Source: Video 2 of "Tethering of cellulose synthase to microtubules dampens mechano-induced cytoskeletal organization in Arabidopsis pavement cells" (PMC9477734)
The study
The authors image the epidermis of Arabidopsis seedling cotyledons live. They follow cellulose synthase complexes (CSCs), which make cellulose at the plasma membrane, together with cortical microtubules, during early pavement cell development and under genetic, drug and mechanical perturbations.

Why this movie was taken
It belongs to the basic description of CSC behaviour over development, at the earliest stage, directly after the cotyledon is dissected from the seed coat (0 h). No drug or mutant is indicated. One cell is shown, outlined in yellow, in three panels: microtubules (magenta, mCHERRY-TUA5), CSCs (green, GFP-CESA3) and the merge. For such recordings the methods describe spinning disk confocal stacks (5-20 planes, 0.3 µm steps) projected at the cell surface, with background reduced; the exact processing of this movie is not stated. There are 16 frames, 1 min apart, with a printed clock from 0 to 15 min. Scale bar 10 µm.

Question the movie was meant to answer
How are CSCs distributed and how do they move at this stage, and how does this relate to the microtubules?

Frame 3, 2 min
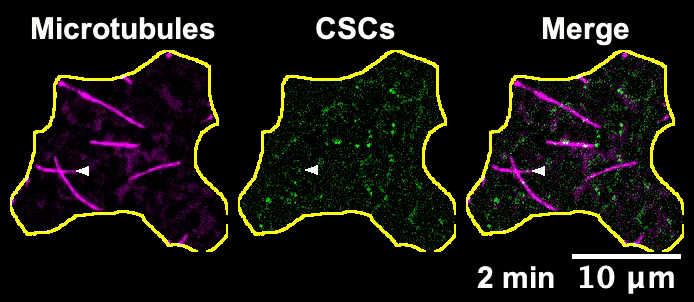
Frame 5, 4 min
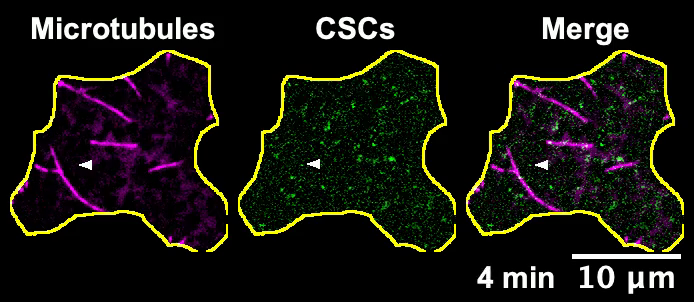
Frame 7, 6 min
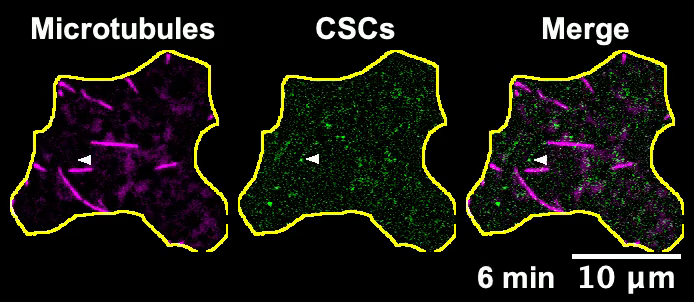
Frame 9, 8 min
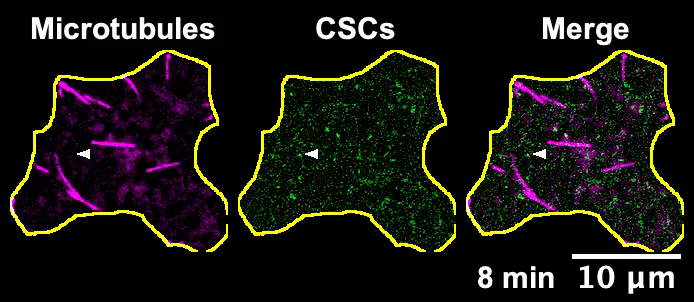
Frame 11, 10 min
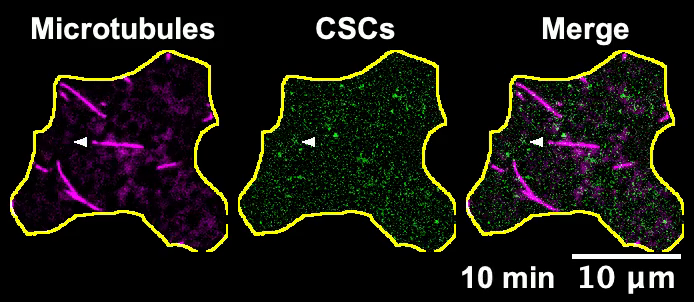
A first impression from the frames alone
The filament repeatedly collapses to the same remnant and regrows from it. Seen: the outer end stays within a few tenths of a micrometre for 15 min. The inner end is long at 2 min and short by 6 min, grows until 9 min, collapses by 10 min, grows until 14 min and collapses at 15 min. All three minima leave a remnant of about 2 µm ending at nearly the same place. The notes log single losses but not this recurrence. Known: rescue need not be random, because lattice repair sites, CLASP patches and bundle ends can favour it. Inference: the remnant may be a protected segment, a short two-microtubule bundle or a fixed rescue site, so a sparse array could survive by cycling on durable stubs rather than by new nucleation. Three minima sampled once a minute could still agree by chance.

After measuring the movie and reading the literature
One microtubule shrinks repeatedly to a similar stub
In one very young leaf cell a single microtubule shrank three times to nearly the same 2-micrometre stub and was seen to regrow twice, but ordinary random shrinking and regrowing could give this, and one-minute images cannot show that the stub is protected.

What is missing comes first. A protected stub would need imaging every few seconds, a CLASP or end marker, and rescue positions from many filaments. None is available: this is one filament, in one cell, at one-minute intervals. The other five movies show dense arrays and cannot test it.

The movement is real. A kymograph shows the inner end withdrawing to x = 155 at 6-7 min, 157 at 10 min and 158 at 15 min, with regrowth to 140-141 in between. These minima agree within about 0.28 µm and leave 1.8-2.2 µm. Drift, repeated frames and bleaching are ruled out.

Three details weaken the story. The first loss paused for three frames near x = 148, so only three of four stops agree. The last minimum is the last frame, so regrowth was seen twice. The outer end moved inward by 0.4-0.5 µm before partly returning.

Is the agreement more than chance? Random stops agree this closely in 2-3% of draws; collapses of similar length, in 6.6%; the two completed cycles alone, in 10%. Allowing for seven traced filaments, single-test values of 0.02-0.05 become 0.13-0.30. Elsewhere in the cell, the lower-left tip turns at scattered places, and the two stubs at the upper edge disappear by the end, though there the outline confounds the reading.

Mechanism is untested. A lasting two-filament stub should be twice as bright as its extension. The extension has about 0.75-1.0 of the stub's signal at t0-t2, t8, t9 and t13, but 0.66 at t14, so a bundle is disfavoured, not excluded. Cellulose synthase signal at the stop is only 0.8 SD above the field, and there is no peak at the four frames of minimum length, although brief peaks occur in four others. A repair patch, CLASP or local attachment stays possible. Published plus-end rates in cotyledon epidermis, with frequent rescue, mean that whole cycles may be hidden between frames.

The paper shows this cell as a time average (Fig. 1) and as snapshots and averages (Supplementary Figs 2 and 3). In what I read it does not analyse microtubule end dynamics. Catastrophe and rescue in this tissue and rescue at defined lattice places in vitro are known.

Verdict: a correctly seen pattern, most likely ordinary catastrophe and rescue (about 68%), with a fixed rescue site possible (about 19%). That stubs maintain the array is speculation.

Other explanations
1. Local rescue-favouring site or stabilised lattice: about 19%. For: 0.28 µm agreement, two regrowths from it. Against: selection-adjusted p, the t3-t5 stop outside it, no marker.
2. Short two-microtubule bundle: about 9%. Integrated brightness of the extension (x 148-154) against the core (mean of x 158-164 and 165-171): about 0.75 at t0, 1.03 at t1, 0.89 at t2, 0.86 at t8, 0.92 at t9, 0.83 at t13, but 0.66 at t14 (and 0.56 at x 142-150 at t14). Frames whose tip lies inside the window (t3-t5) are not used. A stable bundle predicts about 0.5 throughout; most frames are far above this, t14 leans towards it. A similar measure shows a probable bundle at upper left: 1119 at t0, 650-760 later. Display processing may compress ratios. Disfavoured, not excluded.
3. CSC tether at the stop: about 3%. Against: time-averaged green at the stop is 23.4, field 19.3, SD 5.4 (0.8 SD); no peak at the stop at t6, t7, t10 or t15. For: weak positive green at x 152-162 in nearly every frame (z 0.0-1.6, against about -0.4 to 0.7 in the rest of the stub), and peaks at x 155-161 in 4 of 16 frames (t1, t5, t11, t13), t5 being just before the stop at 155.
4. Focus or projection artefact: about 1%. Registration is stable and neighbours do not shorten together; lifting out of the projected layer is not strictly excluded.
5. Aliasing, overlapping all of these: published plus-end rates (7.4 µm/min growth, 18.7 µm/min shrinkage) would allow unseen cycles. Regrowth of 0.6-0.8 µm/min between frames would limit hidden depth to about 0.7 µm only if it is the true rate.

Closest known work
Nearest: PMC5443160 (opened), catastrophe and rescue measured in Arabidopsis cotyledon epidermis; same tissue, but rescue positions not analysed in the passages read.
PMC3260198 (opened): GTP-analogue islands reproducibly induce rescue in vitro; the fixed-place idea, with made islands.
PMC7280784 (opened): CLASP promotes lattice repair and rescue along the lattice in vitro; candidate mechanism, no plant cell.
PMC4715342 (opened): encounter-based catastrophe in Arabidopsis cortical arrays; discusses local CLASP stabilisation, not repeat rescue.
PMC13229199 (abstract only): spastin nanodamage sites promote rescue in vitro.
Left as new: only the possibility of repeated rescue at one place on a plant cortical microtubule, for which I found no paper in ten searches, and which one filament does not establish.

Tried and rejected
Drift, repeated frames, bleaching and saturation: rejected as causes. Two-microtubule remnant by brightness: no consistent 2:1 step, t14 equivocal. Persistent CSC at the stop: not found, weak excess only.
Other filaments: the lower-left curve's tip has its shortest points at 27 (t0-t1), 27 (t6), 20 (t10) and 19 px (t12), so one pair agrees and later ones do not. The two upper-edge stubs sit at the outline, and both fall below threshold by the end (t13-t15 for one, t15 for the other), which does not fit durable stubs. The fixed segment at 25-31 px on the left path is a crossing filament. The upper-left filament splits and leaves my path, so its end could not be scored.
Other movies: too dense. Random-stop simulation: not significant after allowing for the choice among filaments.

